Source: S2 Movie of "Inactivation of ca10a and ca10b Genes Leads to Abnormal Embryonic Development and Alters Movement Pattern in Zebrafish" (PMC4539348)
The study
The authors knock down ca10a or ca10b, which code for carbonic anhydrase related proteins, with antisense morpholinos injected at the one- to two-cell stage, and examine the development and swimming of the larvae.

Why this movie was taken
It is the ca10a morphant recording in a set of three; the others are wild type (S1) and ca10b morphant (S3). Larvae at 5 days post fertilization were put in a Petri dish of embryonic medium (5 per dish), left to settle for 2 min and filmed through a stereomicroscope. The dose was low, chosen to give larvae without obvious body defects; the text cites these movies at both 50 and 100 µM of the splice-blocking morpholino MO2, so the exact dose is unsure. Single panel, greyscale transmitted light, no fluorescent marker. No clock or scale bar is seen in the frames provided; frame interval is not stated, and many frames in the file are repeats.

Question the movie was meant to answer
How does a ca10a morphant larva move and hold its body in the dish?

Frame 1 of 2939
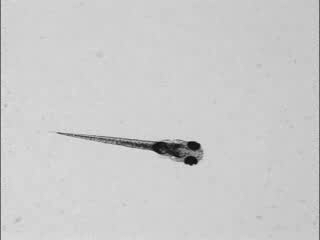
The subject is a 5-day zebrafish larva, an age at which normal larvae swim in short bouts of tail beats separated by glides and rests. Hindbrain neurons start and steer each bout, spinal circuits alternate left and right motor neurons, and the trunk muscle bends the tail. The otolith organs of the inner ear, acting through vestibular and cerebellar circuits, keep the back upward, while an inflated swim bladder supports buoyancy. Ca10a is a carbonic anhydrase relative that lacks the residues needed for catalysis, so its loss probably acts through protein interactions rather than acid-base chemistry. Later work links CA10 to neurexins at synapses, and mutations in the related CA8 cause ataxia. The movie therefore tests whether reducing Ca10a disturbs movement or balance.

At this moment the larva holds itself extended, with no tail bend, so no swimming stroke is under way; one frame cannot separate rest from gliding. Both pigmented eyes show on either side of the head, as expected for a roughly level body rather than one lying on its side, although back-up and belly-up are hard to tell apart. The dark oval behind the head probably marks the swim bladder and overlying pigment. The trunk is straight and slender, fitting the low dose, so any abnormal swimming would not have an obvious body deformity to explain it.

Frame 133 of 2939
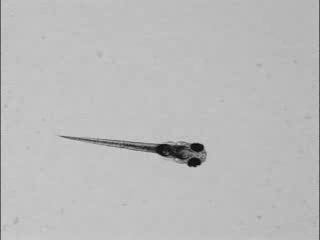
The larva already makes two small swimming efforts, separated by stillness. Very early, both pectoral fins swing out together while the trunk stays straight. About 90 frames later both fins swing out again and the tail tip curls to one side, relaxing within a few frames. The head slips back by about 1% of body length as the fins open, then moves forward as they return, which fits a fin recovery stroke followed by a weak power stroke. The larva ends only about 2.5% of its body length further on, with its heading almost unchanged, while specks on the dish stay put. Most of this small gain comes in steps with the efforts, so muscle rather than current probably drives it.

Hindbrain and spinal circuits can therefore start a brief act that couples fins to caudal muscle, but it recruits no visible trunk bend and gives little thrust. Both eyes keep their spacing, so the larva does not roll. Normal larvae also make small fin and tail adjustments, so this alone does not reveal a ca10a defect.

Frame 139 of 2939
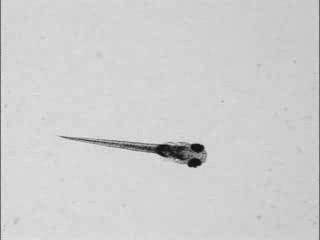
The larva is still between efforts: its trunk is straight, its fins are folded and both eyes keep the same spacing, so neither a stroke nor a roll has begun. Any movement is at most a sliver of an eye's width, too small to attribute to muscle or current.

The whole field brightens abruptly at the start of this interval. Similar jumps have already come and gone several times, so lamp flicker or camera adjustment is more likely than a meaningful light stimulus to the retina. No tail bend follows in these few frames, which cannot be read as a sensory or motor deficit: in normal larvae responses to light can take a few hundred milliseconds, and this interval is probably too short to tell.

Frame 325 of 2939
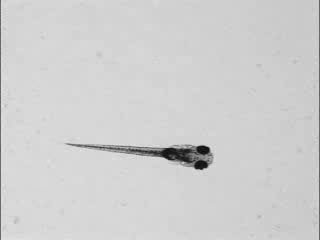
The larva makes three more brief efforts, each one a small fin and tail act rather than a full swimming bout. In the first and last, a pectoral fin swings out, the tail tip curls to the same side as before and then relaxes within a few frames; the middle effort is fainter, with a slight tip deflection and one fin leaving the body. Between efforts the trunk lies straight and the fins fold back.

The larva advances by about a twentieth of its body length and turns about two degrees toward the curled side, and most of this comes in small steps at the efforts, with only slight creep between them. Caudal muscle and fins therefore probably supply most of the movement, although a weak current could add the rest. The circuits that start movement are active, yet each command stays confined to fins and the end of the tail.

Both eyes keep their spacing, so no roll develops; passive buoyancy may contribute to this as much as active vestibular control. Such one-sided, tail-end bends also occur in normal larvae during small orienting turns (PMC3281131), so they are not by themselves abnormal.

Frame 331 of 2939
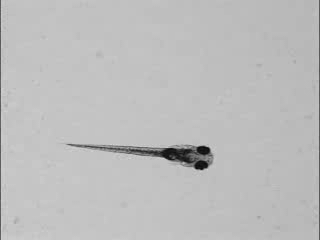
The larva is at rest just after a tail flick: its trunk is straight, its fins are folded, its heading is unchanged and both eyes keep their spacing. Any shift is too small to count as a stroke, so the motor circuits give no visible output here and the level posture continues to hold.

The field dims abruptly. In normal larvae a strong, sudden loss of light can trigger a deep turning bend called an O-bend, often after a few hundred milliseconds, but the brightness has been jumping both ways throughout, so flicker or camera adjustment is the likelier cause. The lack of a bend over these few frames says little about vision or Ca10a.

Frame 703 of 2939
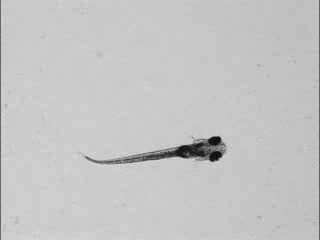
The larva's efforts become stronger and recur about every 50 to 80 frames, giving six in this interval. The first two are mainly fin strokes with a faint curl of the tail tip. In the third, bending spreads well forward along the trunk and the larva turns by about five degrees at once, so many more muscle segments on one side contract. The next three are again tail-end curls. Every curl goes to the same side, and the tail relaxes to straight after each.

The pectoral fins often swing out together just before the tail curls, and the fin on the curled side stays out longest. In normal larvae, fins alternate during slow forward swimming but usually beat in unison during J-turns, where the tail end bends one way and the body turns with little travel (PMC3281131). This act resembles the latter.

Thrust is small: the head slips back slightly as the fins open, then gains one or two percent of body length per effort, about a tenth in all. The heading turns by about 12 degrees toward the curled side, mostly in steps at the efforts, which points to muscle rather than current. Both eyes stay evenly spaced. Gentle manoeuvring could explain this as well as a ca10a defect.

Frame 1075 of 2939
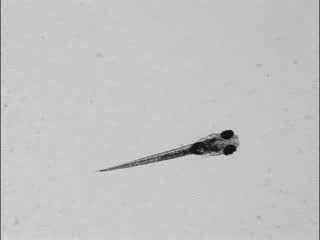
The larva relaxes its last curl, then keeps producing short efforts rather than returning to lasting rest. Five more follow, separated by pauses in which the body is straight and the fins folded. In the first two, both pectoral fins swing out while the tail tip bends slightly toward the opposite side from before. The third starts with a small opposite bend and swings into a curl toward the usual side. The fourth is slight, and the fifth is a clear curl to the usual side.

Caudal muscle on both sides can therefore be recruited, once within a single effort, although the usual side still gives the larger bends. The larva gains about a tenth of its body length and turns by about seven degrees toward that side, nearly all in steps of one to two percent and one to two degrees at the efforts. It barely moves between them, which argues against passive drift.

Eye spacing holds, so no roll follows any effort. Movement initiation is regular, but each command ends after one or two weak bends; whether that is a ca10a effect or normal gentle manoeuvring cannot be told from this larva alone.

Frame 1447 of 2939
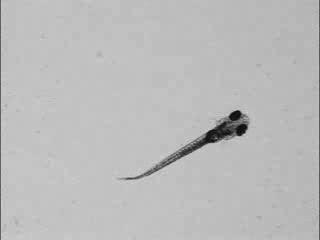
The larva makes a run of turning efforts, five complete and a sixth just under way, all bending the tail toward the same side. Most are curls of the tail end, often preceded by both pectoral fins swinging out. In the second, the bend is first seen well forward in the trunk and then appears as a curl at the tail end, as a wave travelling tailward would. That effort turns the larva by about six degrees, the largest single step here.

The heading changes by about 15 degrees in total, toward the curled side and almost entirely in steps at the efforts, while the head gains only about 11% of body length. One-sided bends that turn more than they propel resemble the J-turns of normal larvae (PMC3281131), although no prey is visible. Hindbrain turning circuits that hold one direction over several bouts could produce such a run, as in normal exploring larvae (PMC4841782), but that link is a guess.

Eye spacing holds, so balance is not visibly disturbed. Spinal circuits drive small turns repeatedly, yet no sustained left-right bout appears.

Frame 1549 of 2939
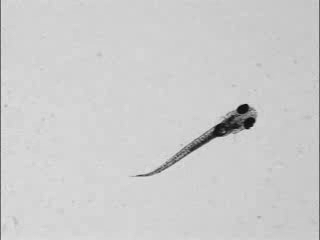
The larva releases its curl and makes two further efforts, and both now bend the tail to each side in turn. In the first, the tail tip curls weakly toward the usual side and the rear of the tail then bends the other way. In the second, the rear of the tail bends first toward the opposite side, then swings into a deep curl toward the usual side, with a gentle bend reaching forward into the trunk. Left-right alternation therefore appears within single efforts, a step from one-sided turning toward a propulsive stroke.

The head advances in steps during the bending and holds still in between, gaining about 7% of body length with a turn of roughly 3 degrees toward the usual side. This stop-and-go pattern fits muscle-driven thrust. Contraction probably recruits more muscle segments in the second effort, though water resistance can also shape the flexible tip.

Posture stays level. Spinal circuits evidently alternate the two sides, but each effort still ends after about one cycle, which could be weak bout generation or normal slow manoeuvring.

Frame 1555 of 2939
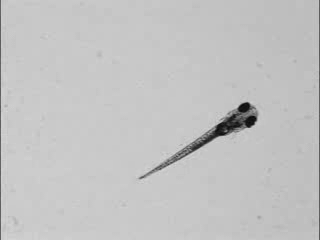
The larva ends its two-sided stroke. Both the deep curl at the tail tip and the gentler trunk bend ahead of it are gone within these few frames, leaving the body straight. The muscle on the curled side has probably relaxed, with recoil of the stiff notochord and perhaps contraction on the opposite side pulling the tail back to the midline. The tail does not overshoot in the sampled frames, so the alternation seen just before stops here instead of continuing into a longer bout, although a very brief further beat could be missed.

As the tail straightens, the head advances by about 1.4% of body length along its axis, with no clear turn. That fits weak thrust from the recovery stroke. Eye spacing holds, so the larva does not roll.

The field dims slightly again, as it has repeatedly, and the straightening cannot be read as a response to light.

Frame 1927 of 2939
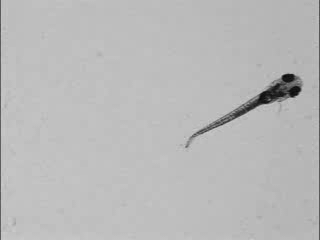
The larva now enters its most productive phase so far, advancing by about 36% of its body length in seven strokes, with an eighth beginning. They recur every 40 to 55 frames, and most bend the tail end first to one side and then to the other, sometimes with an S-shaped wave along the rear trunk. Left and right spinal motor circuits thus alternate within a stroke, but each stroke stops after about one cycle and the body then lies straight.

Most strokes gain three to five percent of body length. The seventh is the largest: both pectoral fins swing out, the tail sweeps across to a deep curl on the opposite side, and the head gains about 8% in one go. Movement nearly stops after each stroke, so glides are short and muscle supplies the thrust.

The heading first rises by about three degrees, then swings back by about four in that large stroke, ending the long run of turns to one side. During it, the eye on the side away from the final curl rotates its front toward the midline, perhaps a gaze shift with the turn.

Eye spacing stays even, so no roll appears. Bending remains mostly tail-end, compatible with weak bouts or normal slow swimming.

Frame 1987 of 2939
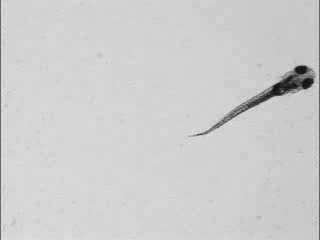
The larva swims in two nearly identical strokes separated by a pause, and the sequence shows how it makes thrust. In each, the tail end is first curled sharply toward one side, then sweeps across into a curl toward the other, with the rear trunk bent the opposite way to the tip in an S. The body then straightens and holds nearly still until the second stroke begins. Left-right alternation along the trunk therefore repeats in the same order, although the flexible tip could partly be trailing passively.

The head gains roughly 5 to 6% of body length per stroke, but almost nothing while straight. Movement therefore comes mainly from muscle, with little glide or drift.

The pectoral fins take turns: the fin on the side of the first curl is out with that curl, and the opposite fin follows as the tail crosses over. Alternating fins are typical of normal slow swimming (PMC3281131), though there the fin opposite the tail bend is the one extended, and the sampling here is too coarse to fix the phase. Eye spacing holds, so the larva stays level. Spinal coordination works here, yet each effort remains brief.

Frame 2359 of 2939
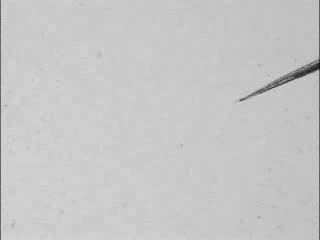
The larva keeps swimming by the same short strokes, seven more in this interval, and they carry its head out of view. Most bend the tail end first to one side and then to the other, and the body lies straight for some tens of frames between strokes. Rhythmic commands from hindbrain to spinal cord therefore continue, each producing about one left-right cycle before stopping.

The larva advances by about a third of its body length in total, moving mainly in steps when the tail bends and little while straight. A current or long glides are not needed to explain this. Each step becomes shorter toward the end of the interval, and the last stroke is a strong one-sided curl that turns the larva by about three degrees while adding little travel. Over the interval the heading changes by about six degrees, opposite to the earlier run of turns.

Eye spacing is lost as the head leaves, so roll, gaze and later fin use can no longer be judged. The repeated, coordinated strokes show no gross motor failure, but do not exclude a subtler ca10a effect on how many beats a bout contains.

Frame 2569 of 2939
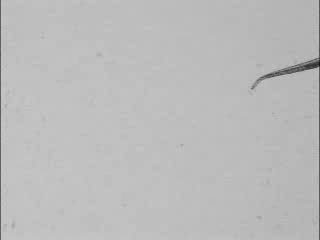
The larva slows down with only its rear trunk and tail in view, but its efforts continue at a similar rate: three are completed and a fourth has begun. Two of them are two-sided, with the tail tip curling first one way before the rear tail bends the other way; the other complete one and the one now under way are sampled only as curls to that second side. The deeper bends all fall on this second side, so caudal muscle there probably contracts more strongly while the opposite side still takes part.

The tail shifts sideways about as much as it advances, each by roughly 7 to 8% of body length, and the heading turns by about six degrees toward the more strongly curled side. The strokes therefore steer about as much as they propel.

The hidden head could be meeting the dish wall, or its fins could be holding it in place. Biased bending might reflect a ca10a effect, but it now favours the side opposite to the earlier turning run, so it is not a fixed asymmetry, and ordinary turning would look alike. Brightness fluctuates without matching the curls, so light does not obviously drive them.

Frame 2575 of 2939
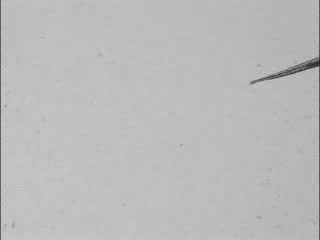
The larva releases its latest tail flick: the sharp curl at the tail end is gone within these few frames, leaving the rear trunk and tail nearly straight. Caudal muscle on the curled side has probably stopped contracting, with elastic recoil of the notochord and perhaps a brief opposite-side contraction restoring the midline. The tail does not swing past straight, so this flick is sampled as one-sided, unlike the two-sided stroke before it, though an opposite beat could fall between samples.

The recovery gives little thrust. The visible trunk stays almost in place, and any advance is too small to separate from the tail's change of shape. The straightened tail lies only about two degrees off the previous trunk line, which could reflect either slight turning or incomplete relaxation. This fits steering or holding position better than propulsion, and a head pressed against the dish wall remains possible. Muscle relaxation looks prompt, but ordinary small manoeuvres would look the same, so nothing here isolates a ca10a effect.

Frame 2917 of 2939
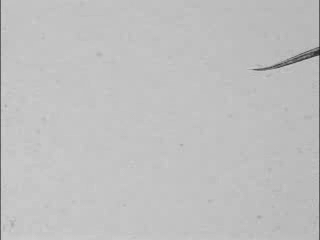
The larva makes four more tail-end efforts but travels little, and the pauses between them lengthen to roughly 75 to 115 frames. In the first, the tip curls one way and the rear tail then bends the other way. The second is a slight one-way bend, the third is again two-sided, and the last is a clear curl that is just being held. Left-right alternation thus survives within an effort, while the drive to start efforts appears to be falling.

Between the second and third efforts the straight rear trunk slowly pivots by about four degrees with the tail tip nearly fixed. No tail bend accompanies this, so fin strokes out of view, contact with the dish wall or a current could be responsible. Overall the tail moves sideways by about 7% of body length and forward by about 5%, which supports steering or holding position.

This larva so far moves by brief, repeated, mostly tail-end efforts of about one cycle each, and it stays level while its eyes are visible. That could reflect impaired swimming drive after ca10a knockdown, but a single larva cannot show it.

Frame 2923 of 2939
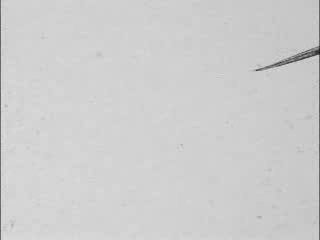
The larva releases the tail flick almost at once. The bend at the tail end is gone by the first sample and the rear trunk and tail then stay straight, so caudal muscle on that side has probably stopped contracting. Elastic recoil of the notochord, perhaps with a brief opposite-side contraction, would restore the midline. The tail settles without a visible swing past straight, so this flick is sampled as a single bend, in contrast to the two-sided stroke before it, although a very fast opposite beat could be missed. Relaxation looks prompt after bends to either side, which weakens the idea of a one-sided motor bias.

The rear trunk keeps nearly the same heading, and its tiny shift is too small to show useful thrust. The field brightens as the tail straightens, but such fluctuations have recurred without matching the flicks, so a light response cannot be inferred. Nothing here separates a ca10a effect from normal small manoeuvres.

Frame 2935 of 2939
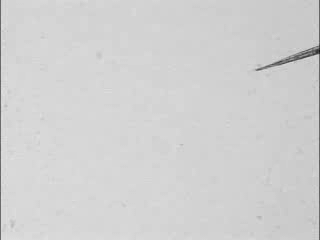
The larva rests after its last tail flick. The rear trunk and tail stay straight in every sampled frame, and neither the tail tip nor the heading shifts by more than the flicker between frames, so no new contraction of the caudal muscle is visible. No opposite beat follows, which supports reading that flick as a single burst that ended rather than the first half-cycle of an alternating bout. The interval is very short, however, and some of its frames may be repeats, so the pause could be briefer than it looks.

The lack of drift also suggests little current here, or a body held in place by the dish wall or by fins that are out of view. Normal larvae pause between efforts too, so this rest adds no evidence of a ca10a defect, and balance cannot be judged with the eyes hidden.

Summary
A larval zebrafish swims when hindbrain circuits start a bout, spinal circuits alternate left and right motor neurons, and trunk muscle bends the tail; pectoral fins help at low speed, while vestibular circuits and buoyancy keep the body level. Frame interval is unknown, so times are frame numbers. This ca10a morphant moves throughout by brief, separate efforts, nearly fifty in the whole recording, with a straight, almost still body between them. From 1 to about 450 the efforts are fin strokes with faint tail-tip curls, gaining little. From about 500 to 1450 stronger curls, almost all toward one side, turn it by some 30 degrees in steps; the largest steps, near 500 and 1225, involve the trunk. From about 1500 to 2300 most strokes bend the tail to both sides in turn and recur about every 50 frames. This is its best progress, about 36% of body length between 1555 and 1927, and it carries the head out of view by about 2200. From 2340 to 2640 the deeper bends favour the opposite side and progress slows. Efforts then become sparser, and the larva is at rest by 2935.

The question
The movie answers this well for one larva. It holds its body straight and level, and moves by short, mostly tail-end flicks or single left-right strokes coupled to fin strokes, each followed by a stop. No effort in the sampled frames grows into a vigorous, sustained bout. Between frames 500 and 2060 over 90% of its forward progress falls around these efforts, so muscle rather than drift moves it. Eye spacing varies by less than 2% around its mean until the head leaves, so it does not roll. In the paper's wild-type movie (S1), larvae make deep whole-body bends, turn by tens of degrees and can jump by a fifth or more of a body length within five file frames; this larva never moves more than about 3% in that span. The ca10b morphants (S3) swim vigorously at first and then lie mostly still. This supports weak, small-amplitude swimming in this larva, but frame rates may differ between files, and one larva without a control-morpholino comparison cannot establish a ca10a effect.

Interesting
First, efforts start regularly but end after one or two bends (96, 701, 1341, 1931, 2021). Starting a bout therefore looks intact, whereas keeping the rhythm going or recruiting front muscle could be weak; confidence is moderate for the pattern and low for the cause. High-speed filming with motor nerve recordings, in control and RNA-rescued morphants, would test this.

Second, turns come in a long run toward one side, then strokes become two-sided, then the bias reverses. Normal larvae also chain turns in one direction through a hindbrain turning region (PMC4841782), so this may be a normal, changing turn state rather than a fixed asymmetry. Long tracking with hindbrain calcium imaging would help.

Third, the fins often swing out together before one-sided curls, but take turns during the two-sided strokes (1926 to 1986). Normal larvae make a similar distinction between J-turns and slow swims (PMC3281131), so fin-tail coordination may be largely spared. The head slips back slightly as the fins open, so part of each effort may be lost. High-speed fin imaging in wild type and morphants would show whether this is abnormal.

